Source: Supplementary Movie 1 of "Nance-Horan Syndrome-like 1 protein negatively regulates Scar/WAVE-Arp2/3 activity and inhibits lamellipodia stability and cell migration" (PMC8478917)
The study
The authors study NHSL1 (Nance-Horan Syndrome-like 1), a little-investigated protein, in cultured cells. They ask where it is in the cell, what it binds, and whether it plays a part in lamellipodia (thin sheet-like protrusions driven by actin) and in cell migration.

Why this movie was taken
It is part of the first description of the protein. Live B16-F1 mouse melanoma cells, a line known for large lamellipodia on flat substrates, express full-length human NHSL1 fused to EGFP and are plated on laminin. Left panel: EGFP on the N-terminus (EGFP-NHSL1). Right panel: EGFP on the C-terminus (NHSL1-EGFP). The grey signal is EGFP fluorescence, so brighter means more tagged protein, or thicker cell, since this is wide-field imaging. One frame every 10 s; the clock is in minutes:seconds and runs from 00:00 to 10:00. The left panel is black in the last frame, probably because its recording is shorter. Scale bar 20 µm.

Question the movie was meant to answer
Where in a living, moving cell is tagged NHSL1 found, and does it matter which end carries the tag?

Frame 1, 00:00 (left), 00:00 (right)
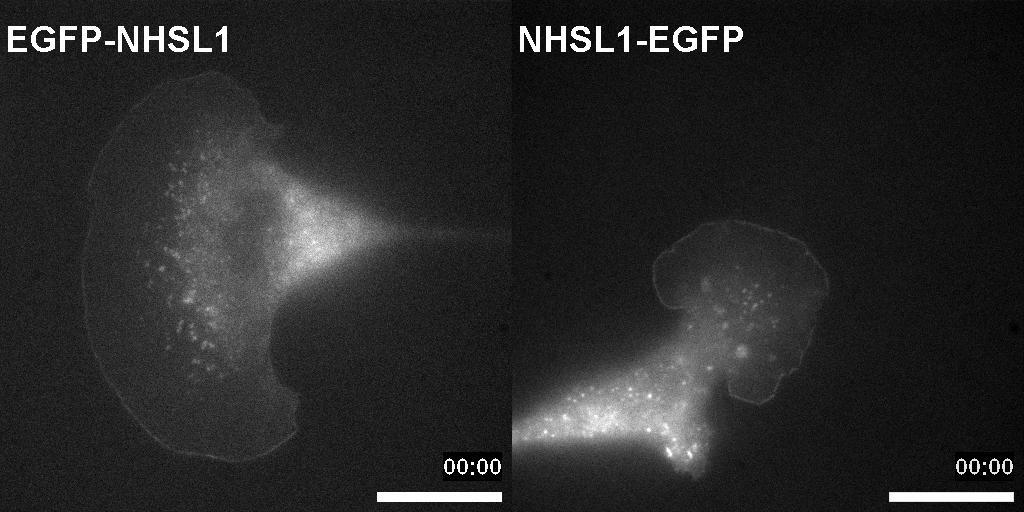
A B16-F1 cell crawls on laminin by extending a lamellipodium, a thin sheet in which Rac and the Scar/WAVE complex activate Arp2/3 at the front membrane. Branched actin grows there and pushes the membrane forward, while adhesions beneath and behind the sheet provide grip and the body follows. Proteins that set the pace of this machinery often sit right at the membrane edge, so NHSL1's position is a first clue to its role. Tagging each end in turn tests whether EGFP masks a targeting region; related NHS proteins carry a WAVE-homology domain near the N-terminus.

Both cells are already polarised. The EGFP-NHSL1 cell has a crescent-shaped lamellipodium about 60 µm across, with the nucleus, seen as a dimmer oval, behind it and a tapering tail. The NHSL1-EGFP cell has a smaller fan joined by a neck to a thick body. In both, tagged NHSL1 forms a fine line along the lamellipodial edge, brighter than the sheet just behind, which thickness alone would not readily explain. NHSL1 also occupies puncta, crowded ahead of the nucleus in the first cell and scattered through fan and body in the second; these are possibly vesicles or protein clusters. The bright cell bodies largely reflect thickness.

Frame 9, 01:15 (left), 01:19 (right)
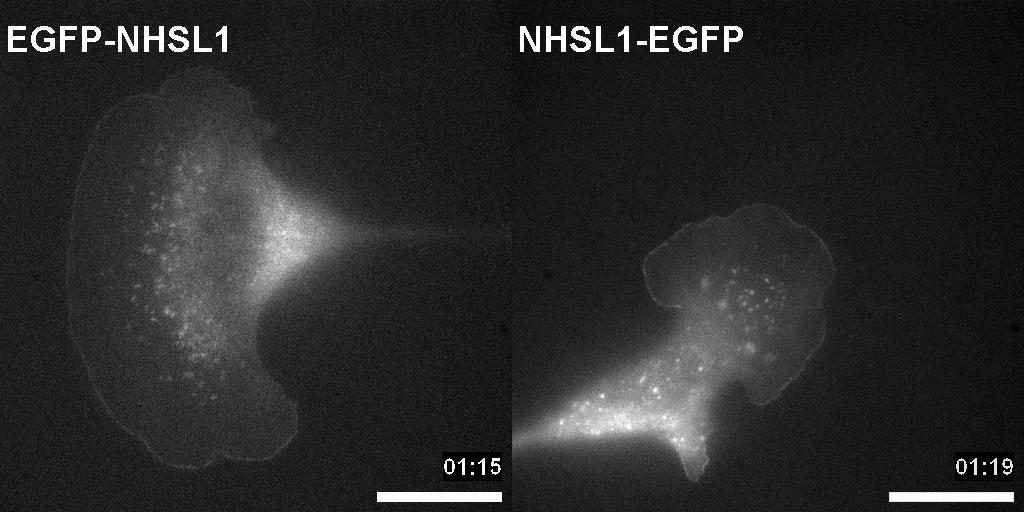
Both cells are advancing, and tagged NHSL1 travels with the moving membrane, as expected if it is held at the edge where actin assembles and not left behind in the network. The EGFP-NHSL1 cell's front gains about 2 to 3 µm in 75 s, roughly 2 µm/min. Its nucleus and the concave margin behind the lower wing move forward by about as much, so protrusion, adhesion and rear contraction are probably well coupled. The tapered apex of the body, where it narrows into the tail, draws in by about 6 µm, more than twice as far, so contraction is probably also shortening the cell's rear. The puncta keep their place ahead of the nucleus, shifting forward with the cell body. They also rearrange individually, which suits mobile vesicles or clusters better than adhesions fixed to laminin.

The NHSL1-EGFP fan pushes out at a similar rate, mainly along the side facing away from the body, while its neck fills in and the body's side projection narrows. Both cells' edges become scalloped, probably because actin assembly varies locally. The fine NHSL1 line follows these contours unevenly in both, so neither tag position abolishes edge targeting.

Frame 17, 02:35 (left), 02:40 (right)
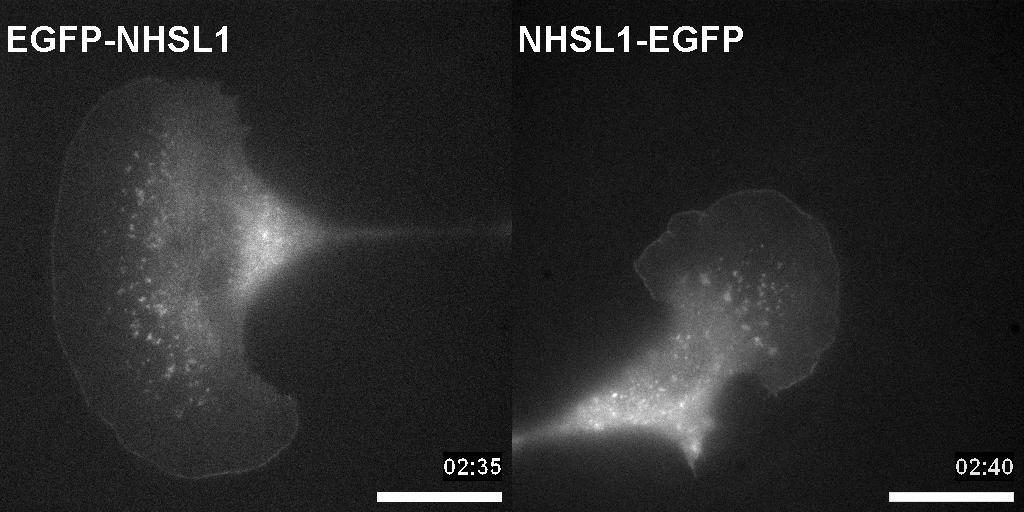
The EGFP-NHSL1 cell keeps gliding at a nearly constant speed, its front gaining another 2 to 3 µm in 80 s. The nucleus and the concave rear follow, and the tail just behind the body is drawn out thinner, so front and rear remain coupled. Notches that broke its edge have filled in, leaving a smoother arc; probably the lagging stretches caught up as actin assembly evened out. NHSL1 still lines this arc, so its edge enrichment does not depend on scalloping.

The NHSL1-EGFP fan is less uniform. It advances about 2 µm on its far side, while a notch forms on one flank and the opposite lower lobe draws back slightly. NHSL1 remains visible along parts of these flanks, suggesting that its presence alone does not set local protrusion speed, although folded membrane could add signal there.

In the first cell, the puncta move forward with the body and stay at least as numerous as before while continuing to rearrange, so the movie gives no sign that they are fusing or being used up.

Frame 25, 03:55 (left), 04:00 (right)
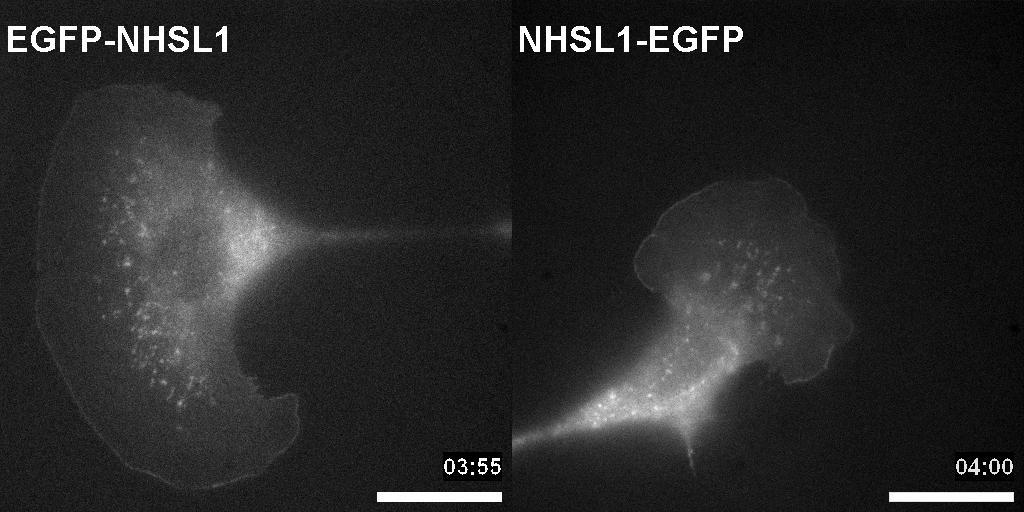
The NHSL1-EGFP cell redistributes protrusion around its fan. The flank notch is filled within about 30 s and stays filled, the top edge gains 1 to 3 µm, most on the side toward that flank, and the lower far side pushes out a new lobe of about 2 µm. Between top and lobe, the far edge barely advances and becomes indented. Local shifts in Rac and Scar/WAVE activity or in adhesion could explain this. Tagged NHSL1 lines the refilled flank and the new lobe, so it is present on freshly extended membrane. The body's side projection thins toward a fibre as its base draws in, probably through rear contraction. The bright arc along the neck may be folded membrane or crowded puncta, so it is weak evidence for local NHSL1 enrichment.

The EGFP-NHSL1 cell keeps gliding at about 2 µm/min, with nucleus and body following and NHSL1 faintly tracing its front. Its lower wing tip hardly moves, suggesting firmer local adhesion. The puncta stay about as numerous ahead of the nucleus.

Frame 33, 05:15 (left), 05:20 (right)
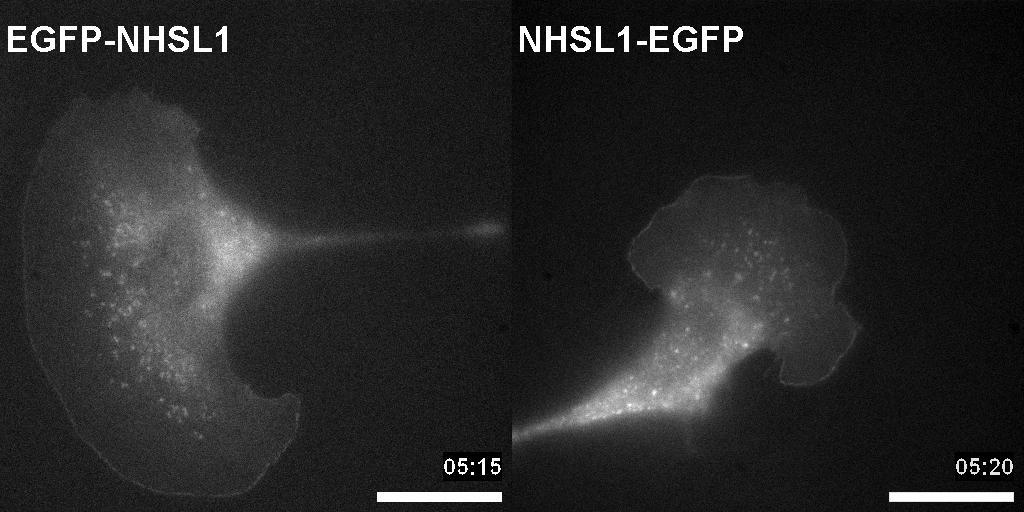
The EGFP-NHSL1 cell keeps gliding, its front gaining about 2 µm in 80 s while the nucleus, puncta and rear keep pace. A swelling in its tail moves forward by at least 3 µm and the tail's tip follows it into view by about 05:05, so the tail is probably being pulled in as contraction overcomes its grip, although material flowing along it could add to the swelling. Protrusion is becoming lopsided: the lower edge extends by about 1 µm, while the upper wing turns ragged and withdraws slightly, possibly through weaker actin assembly or adhesion. NHSL1 still lines the smooth, advancing front and lower edge, but its line sinks into the brightening sheet of the upper wing, which is probably thickening as it pulls back.

The NHSL1-EGFP cell gains about 1 µm at the near flank and 1 to 2 µm at the lower far lobe, with NHSL1 clearest along these edges; the indentation above the lobe deepens from about 2 to 3 µm. The body's side projection continues to collapse, its base pulling in and its fibre almost vanishing, consistent with retraction. The neck's bright arc loses its line-like form within 10 s, but that margin stays as bright, with puncta coming and going, so crowded vesicles or thick cytoplasm explain it as well as folded membrane.

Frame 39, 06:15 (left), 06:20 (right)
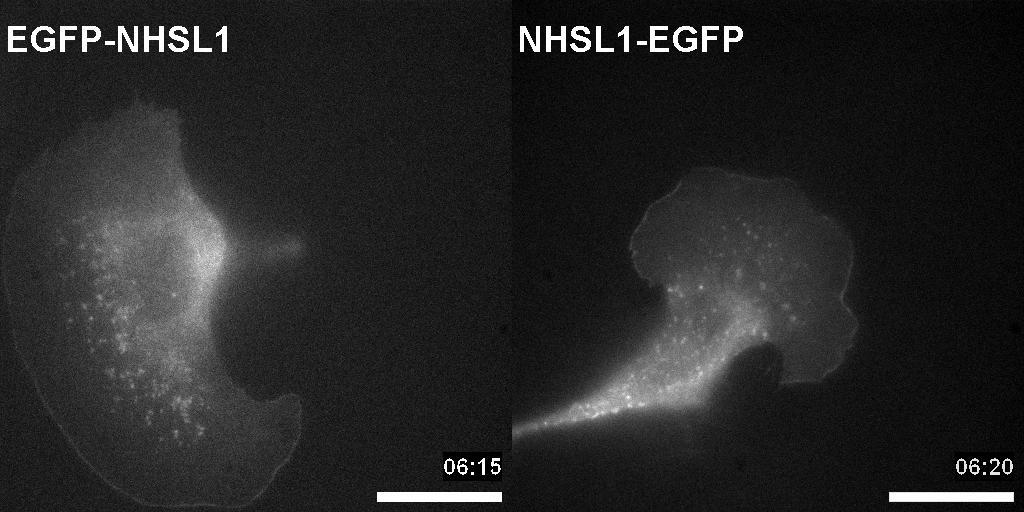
The EGFP-NHSL1 cell lets go at the rear. Its tail end crosses about 30 µm in a minute, fastest at roughly 10 µm in the 10 s after 05:25, then slower with each step. This looks like elastic recoil once the last laminin adhesion fails, probably with actomyosin contraction helping. The tail kinks as it shortens, so it has gone slack, and the blurred stub has perhaps lifted off the laminin. This favours retraction over material flow for the swelling seen earlier. The swelling's brightness probably reflects gathered cytoplasm, not NHSL1 recruitment.

The body's rear apex rounds in by about 6 µm, and the front gains about 2.4 µm, slightly faster than before, perhaps because drag has fallen. The shoulder of the upper wing meanwhile withdraws by about 5 µm into spiky, probably still-attached points, so the cell is losing ground at both its tail and one wing. NHSL1 still lines the advancing front and lower edge, but no line stands out on this withdrawing wing, where the sheet has brightened.

The NHSL1-EGFP cell gains up to about 1 µm at its top edge and about 2 µm on the far side above the lower lobe, so the indentation there shallows from about 3 to 2 µm. Its lower lobe has stalled yet keeps an NHSL1 line, which suggests that the line does not require active advance.

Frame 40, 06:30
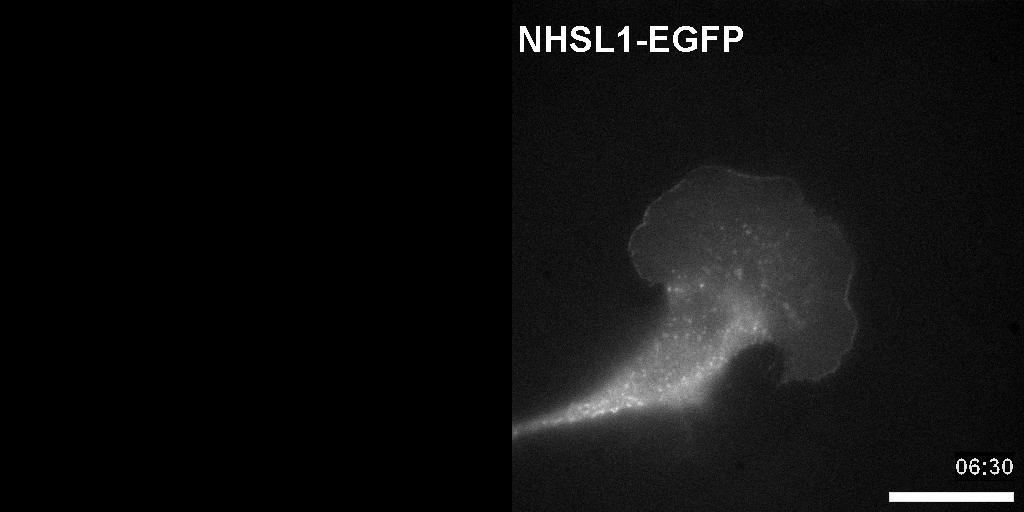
The NHSL1-EGFP cell changes little in these 10 s, as expected for a fan whose edges have been gaining at most about 2 µm a minute. Its outline moves by no more than a fraction of a micrometre. The far upper shoulder looks a little more notched and the indentation above the lower lobe slightly shallower, but these shifts are too small and brief to call protrusion or retraction. NHSL1 still traces the edge as a fine, uneven line, clearest along the near flank and the far side, so C-terminally tagged protein remains at the membrane even where the front is almost still. Many puncta inside the fan have changed position while the outline hardly moved, which again suits mobile vesicles or clusters better than fixed adhesions.

The EGFP-NHSL1 recording has ended, so its blank panel says nothing about that cell, and whether the recoiled tail was absorbed stays unknown.

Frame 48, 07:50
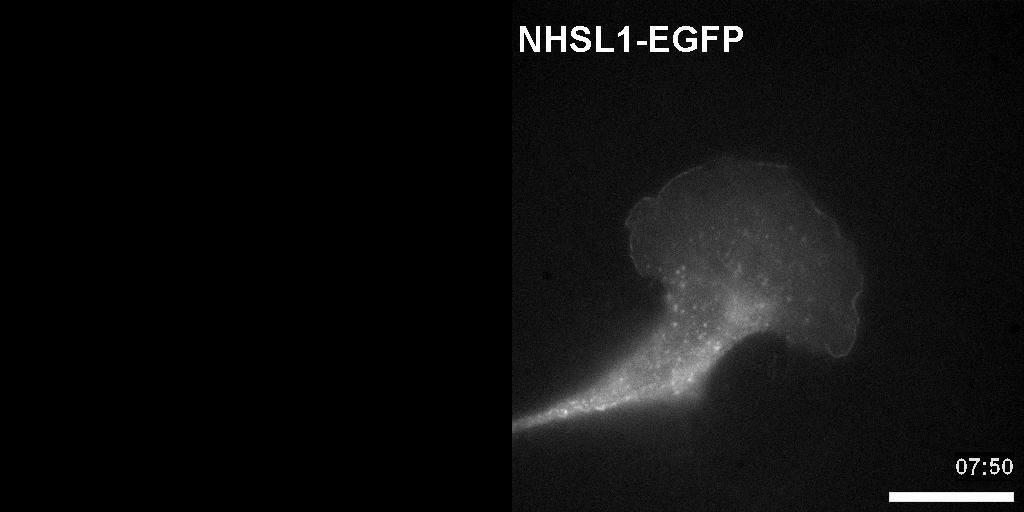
The NHSL1-EGFP cell is shifting its fan forward, giving up its trailing lower lobe while extending elsewhere. The lobe's lower margin draws in by about 4 µm, mostly by 07:40, and the lobe narrows to a rounded tip. Faint strands in the cleared space are probably membrane still stuck to laminin. Weaker actin assembly, failing adhesion or contraction could each drive this withdrawal.

Meanwhile the top edge and the far side above the lobe gain up to about 2 µm. The notch in the far upper shoulder first deepens to about 2 µm by 07:30 and then shallows to about half that by 07:50, so the lamellipodium can restart where it had lagged. The far indentation smooths out by 07:00 but partly reopens as the lobe shrinks.

NHSL1 does not behave alike on all of these edges. It lines the advancing top and the surviving lobe tip, but the stretch of lower margin that withdraws loses its line and becomes soft-edged as it starts to move in. Tagged NHSL1 may leave membrane that stops protruding, or the rim may lift out of focus or fold, which would also blur the line. The body and tail shift only about 1 µm, probably still anchored at the rear.

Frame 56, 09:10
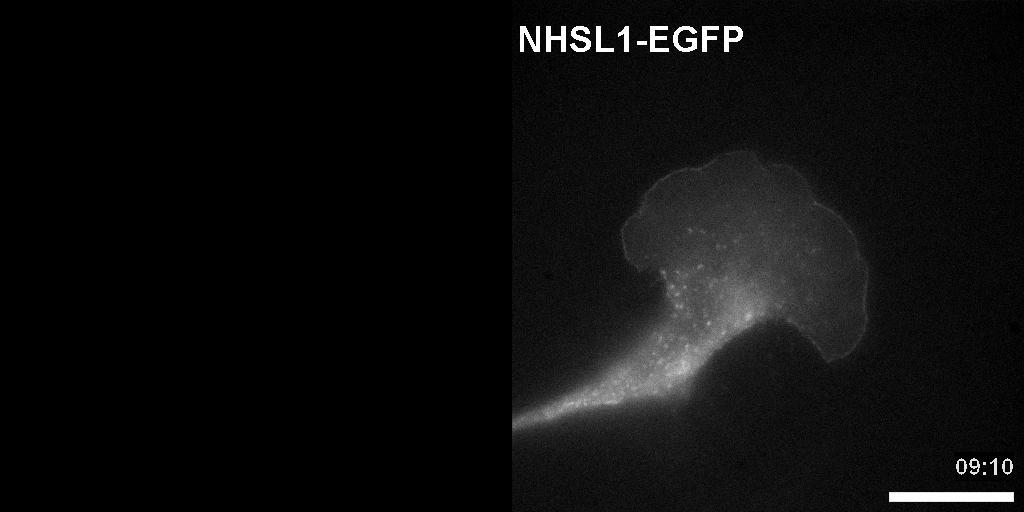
The NHSL1-EGFP cell keeps extending its fan outward while drawing in the margin behind it. The top, near flank and far side each gain only about 1 µm, whereas the concave margin between neck and lower lobe pulls in by roughly 2 to 3 µm, fairly steadily. This combination would move the sheet away from its trailing side, with contraction or failing adhesion a likely cause of the withdrawal. A bright spot, present at the base of this margin by 08:10, rides inward with it; it may be clustered NHSL1 vesicles or gathered membrane. The lower lobe stops shrinking, and its tip becomes angular, perhaps where adhesion still holds it.

The far side smooths again, while the upper shoulder, fairly even at 08:40, is scalloped by 09:00. Protrusion is therefore still being redistributed, probably through local differences in actin assembly or adhesion. NHSL1 follows the new scallops and the smooth far edge. A fine NHSL1 line also spreads from the lobe along the trailing margin, which carried none at 07:50, from about 08:40 and along most of it by 09:10. The protein can therefore return to a margin that has pulled back, or that margin has flattened into focus.

Slightly fewer puncta show in the fan, while many remain in the neck and body. Bleaching or focus could account for this, as could rearward movement.

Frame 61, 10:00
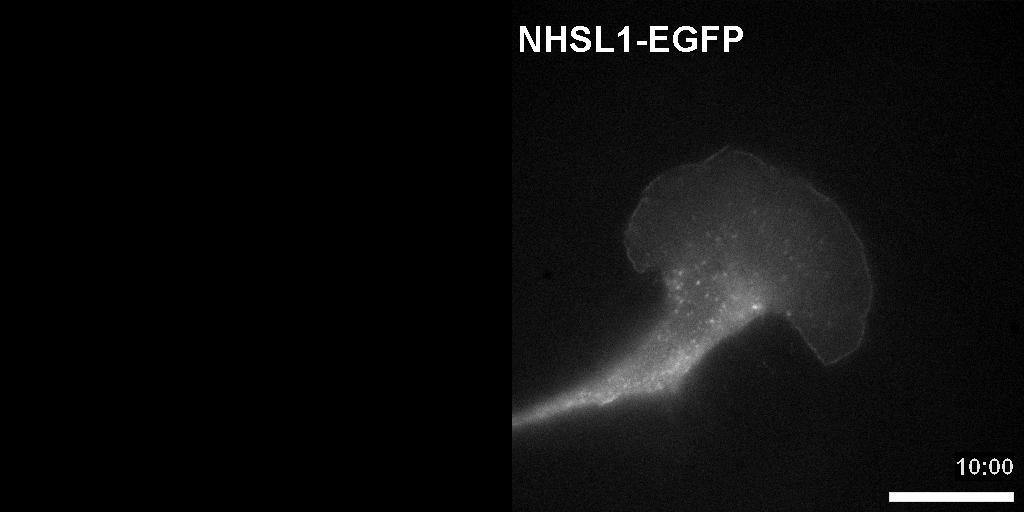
The NHSL1-EGFP cell evens out its front by extending where it had lagged. The scalloped far upper shoulder gains roughly 1 µm as its notches fill, mostly between 09:20 and 09:50, leaving a nearly continuous arc. The top and far side gain under 1 µm, and the near flank loses its notch without advancing. Actin assembly or adhesion has probably recovered in the lagging stretches. Tagged NHSL1 faintly lines the smoothed front and also the straight trailing margin beside the lower lobe, so the line is not confined to advancing membrane; its dimming could be bleaching or focus.

The lower lobe keeps its angular tip. At the concave base of the neck, the bright spot already riding on this margin becomes more compact and persists, possibly clustered NHSL1 vesicles or folded membrane. Puncta still occupy the inner fan, somewhat fewer and dimmer, as bleaching alone could make them.

Across the movie, both tag positions give edge and punctate localisation, so neither tag abolishes targeting. With one cell each and no volume marker, this places NHSL1 at the protrusive machinery but cannot show whether it promotes or restrains protrusion.

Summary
A B16-F1 cell crawls by pushing its front membrane with branched actin, gripping laminin and pulling its rear along. Tagged NHSL1 rides on this front as a fine line and also occupies mobile puncta further back. The EGFP-NHSL1 cell glides steadily, its front gaining about 12 µm by 06:15 (roughly 2 µm/min) with nucleus and puncta keeping pace. The base of its tail narrows by 02:35 and a swelling near the tail's end is creeping forward by 05:15; the tail then recoils roughly 30 µm within a minute, probably as a rear adhesion fails under tension. In that minute the shoulder of its upper wing also withdraws by about 5 µm.

The NHSL1-EGFP cell stays anchored at its rear and reshapes its fan. The top edge gains about 10 to 11 µm and the far side about 7 to 8 µm over ten minutes, with advance slowing after the first few minutes. A flank notch forms by 02:40 and refills by about 03:10, the body's side projection collapses by 06:20, the lower lobe draws in by 07:50, and the front is smoother at 10:00. Local changes in actin assembly or adhesion probably drive this redistribution.

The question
Tagged NHSL1 is found at the lamellipodial edge and in puncta, with diffuse signal in the thicker body. Both tag positions give this pattern: the line and puncta are clear in both cells at 00:00, and the line follows the moving edge at 02:35/02:40 and 06:15/06:20, then in the C-terminally tagged cell at 07:50 and 10:00. In the paper's companion movies, soluble mScarlet and EGFP alone show no such line, so thickness or the fluorescent protein is unlikely to cause it. The movie therefore answers where the tagged protein is clearly, but the tag comparison only partly. Neither tag abolishes targeting, yet one cell each, differing in shape and brightness, cannot exclude modest differences. This movie has no volume or actin marker, the protein is expressed from a construct, and the first recording ends early. Function is not tested.

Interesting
1. NHSL1 lines edges that advance or stall, but its line fades where an edge withdraws: on the lower margin of the C-terminally tagged fan between 06:30 and 08:00, and on the upper wing of the other cell by 06:15. It returns along the trailing margin by 09:10. NHSL1 may mark membrane where the protrusive machinery is engaged; in other work it forms a WAVE Shell Complex in which it replaces WAVE (PMC10272187). I am fairly sure the line fades, less sure why, since a lifting or thickening rim would also blur it. Kymographs of NHSL1 against edge speed under TIRF, with a membrane marker and Scar/WAVE, plus NHSL1 knockout, would test this.

2. Puncta crowd ahead of the nucleus, rearrange individually and are largely absent from the outer lamellipodium. They could be vesicles carrying NHSL1, or protein clusters. Their mobility is clear; their identity is a guess. Endosomal markers, faster imaging and checks of endogenous NHSL1 would distinguish trafficking from overexpression clusters.

3. The EGFP-NHSL1 front gained about 2.4 µm in the minute of tail recoil, against about 2.2 µm in the preceding 80 s and just under 2 µm/min before that. Falling rear drag could speed protrusion, but the rise is small. Confidence is low, from one event. Laser-cutting tails while tracking front speed and traction would test it.

